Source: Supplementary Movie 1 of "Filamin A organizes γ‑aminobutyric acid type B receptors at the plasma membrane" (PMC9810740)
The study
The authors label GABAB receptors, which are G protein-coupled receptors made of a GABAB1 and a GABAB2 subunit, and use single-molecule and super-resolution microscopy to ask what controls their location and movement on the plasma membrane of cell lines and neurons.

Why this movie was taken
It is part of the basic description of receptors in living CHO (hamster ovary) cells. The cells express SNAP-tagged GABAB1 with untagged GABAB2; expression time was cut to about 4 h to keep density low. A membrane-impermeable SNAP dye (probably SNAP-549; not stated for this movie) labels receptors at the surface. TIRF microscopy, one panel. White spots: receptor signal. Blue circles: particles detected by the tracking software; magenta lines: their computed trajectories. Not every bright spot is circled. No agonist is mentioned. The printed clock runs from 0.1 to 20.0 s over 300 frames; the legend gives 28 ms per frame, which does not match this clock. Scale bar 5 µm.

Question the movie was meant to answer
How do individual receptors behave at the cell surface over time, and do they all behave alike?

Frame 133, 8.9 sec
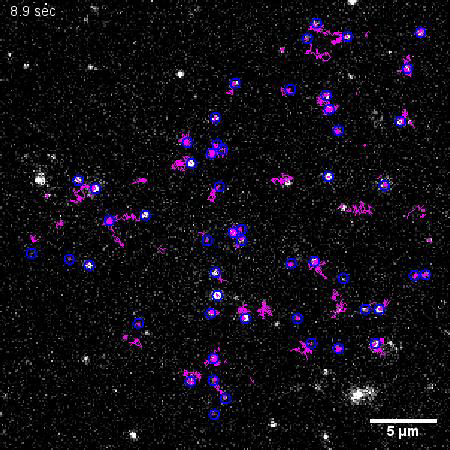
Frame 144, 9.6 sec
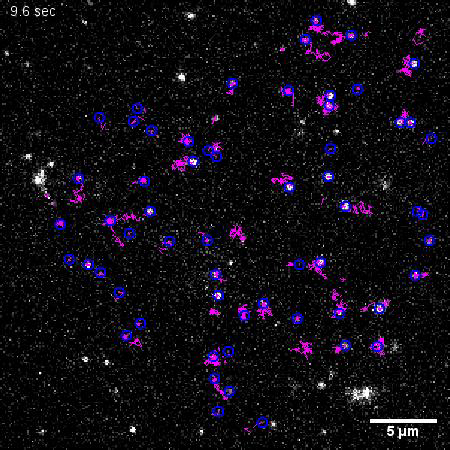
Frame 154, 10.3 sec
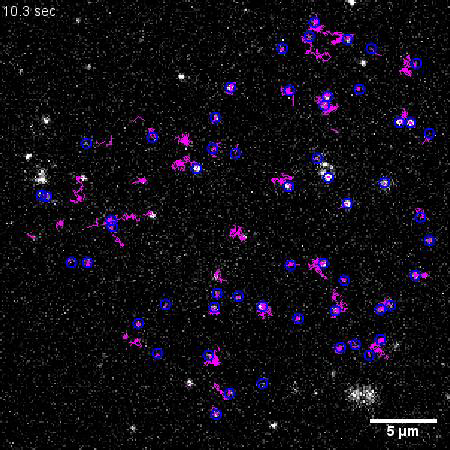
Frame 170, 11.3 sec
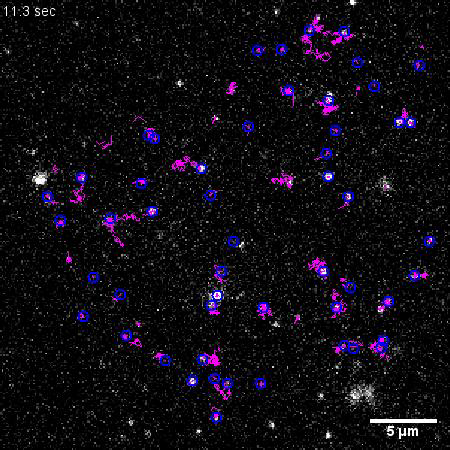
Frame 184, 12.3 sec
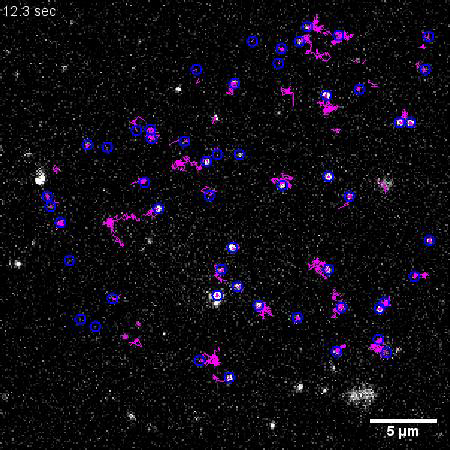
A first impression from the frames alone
A flare and a lasting halo around a held receptor, with extra receptors detected nearby. The held signal flares near 10.1 s, is bright again by 10.9 s, carries a diffuse halo of about a micrometre at 11.3-12.3 s, and loses it by 12.5 s. At 8.6-8.9 s it was bright with little halo, so brightness alone may not explain it. A dim uncircled spot appears beside it at 11.3-11.4 s and is circled by 12.0 s, when more neighbours are tracked than at 10.3 s. Known: surface label can be endocytosed and recycled, and vesicle fusion can spread label sideways. Inference: this could be a docked or fusing recycling compartment. A halo lasting over a second with no expanding ring is not typical of full fusion.

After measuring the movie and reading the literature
A brief halo around one flickering receptor spot
One stationary labelled spot in one movie brightened and carried a lopsided faint halo for about a second, with no lasting gain of receptors around it; a very bright blinking source or blurred light beside it is more likely than a vesicle delivering receptors, but the cause was not tested.

The first reader saw a held receptor flare, carry a halo and gain neighbours, and suggested a docked or fusing recycling compartment. This is one event at one site in one cell. The test that would decide its cause, comparing halo with true peak brightness, cannot be run because the display clips the core, and no vesicle or pH marker was imaged.

The halo is real. With drawn circles and tracks masked, light 0.5-1 µm from the spot rises from 16.6 ± 4.0 to 33.2 in frames 165-185; 15 of 21 frames exceed three standard deviations. The rest of the field does not change. The ring beside this site (37.3) exceeds the 99th centile of 374 other saturated detections (32.3).

Before frame 163 the halo follows the spot's own flicker: in 3 of 3 dark frames it is at background, and it returns with the light. It does not widen significantly (p=0.13). The earlier bright period, said to have little halo, has a left-hand glow in frames 130-132. Other bright spots share a weaker left bias.

Some results point the other way. In 165-185 the core is never dark, so flicker cannot test the main halo, and its left and right sides no longer co-vary (r=0.11, against 0.60 over 150-185). At 186-187 the core is still clipped while the halo has gone. The left-right imbalance is much stronger than on other spots.

The extra receptors are not there. Circles within 2 µm average 3.7, 2.4 and 3.3 in successive ten-frame blocks from 151, within the earlier range of 2.2-4.7. Three of three neighbours followed have earlier detections nearby, although identity across gaps is inferred.

The best reading is a very bright blinking source whose clipped image shows its faint wings (about 50%). An out-of-focus object beside it is close behind (about 28%), since blurred flickering patches occur elsewhere in the movie. A pausing vesicle is left at 7-8%. What is seen is the halo and the flicker; every cause is inference.

The figures and passages checked in the source paper (Figs 1 and 4) do not mention such events. Supplementary figure images were not viewed. Immobile dye spots are a known tracking problem (PMC3774629), and persistent receptor exocytosis is known in neurons (PMC4217495). No other movie gave a usable test (0 of 4). Low interest.

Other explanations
1. Out-of-focus labelled object (endosome, membrane fold, debris) beside the held spot in 165-187: about 28%. For: lopsided halo, low left-right correlation, halo lost while core stays clipped, blurred flickering patches about 1 µm wide elsewhere in the movie (x=384,y=186; x=40,y=177). Against: the two earlier flares (151, 157) vanish with the core.
2. Docked or partly fusing recycling compartment: about 8%. For: halo lasts 1.4 s by the clock (0.6 s at 28 ms per frame); a non-significant outward shift; GABAB receptors recycle. Against: no lasting rise in neighbours, 3 of 3 neighbours detected earlier, no significant spread, halo lost within 1-2 frames. Needed and not possible here: summed signal, pH-sensitive tag, Rab marker.
3. Fast receptors blurred during exposure, or the lower-left neighbour leaking past the mask: about 11%. For: the neighbour comes within about 8-11 px and explains the rise below the core at 182-187. Against: halo also to the right.
4. Noise: about 3%. Against: 15 of 21 frames exceed 3 SD.

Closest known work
PMC3774629 (opened, passages), nearest to the reading kept: dyes bound non-specifically to the substrate give immobile spots that distort receptor tracking in TIRF. Same: stationary bright spots in live-cell receptor TIRF. Different: EGFR affibody dyes; no flare or halo in the passages read.
PMC4217495 (opened, passages), nearest to the vesicle reading: persistent and kiss-and-run exocytosis of surface receptors in neurons, repeated at one site, with lateral spread. Same: recurrent stationary receptor flares. Different: pH-sensitive tag, neurons older than 10 days; here no significant spread and no pH readout.
PMC5525284 (opening only): model of vesicle fusion in TIRF estimating lateral diffusion and release.
PMC9607930 (opening only): GABAB receptors are constitutively internalized and recycled.
What is left as new: nothing beyond one unexplained halo at one spot.

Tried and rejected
Frame-wide focus or background change (flat). Whole-field search for similar flares (site ranks 3rd). A supposed second flare at x=327,y=182 near frame 154: a bright uncircled particle passes in frames 152-154. Ring growth over time (p=0.13). Neighbour increase (none). General camera smear as the whole cause: bias on other spots is far smaller. Halo detector in Movie 5: uninformative. Raw summed signal: impossible, core clipped and overlaid. Left-right co-variation as proof of a common source: holds over 150-185 but not within 165-185.

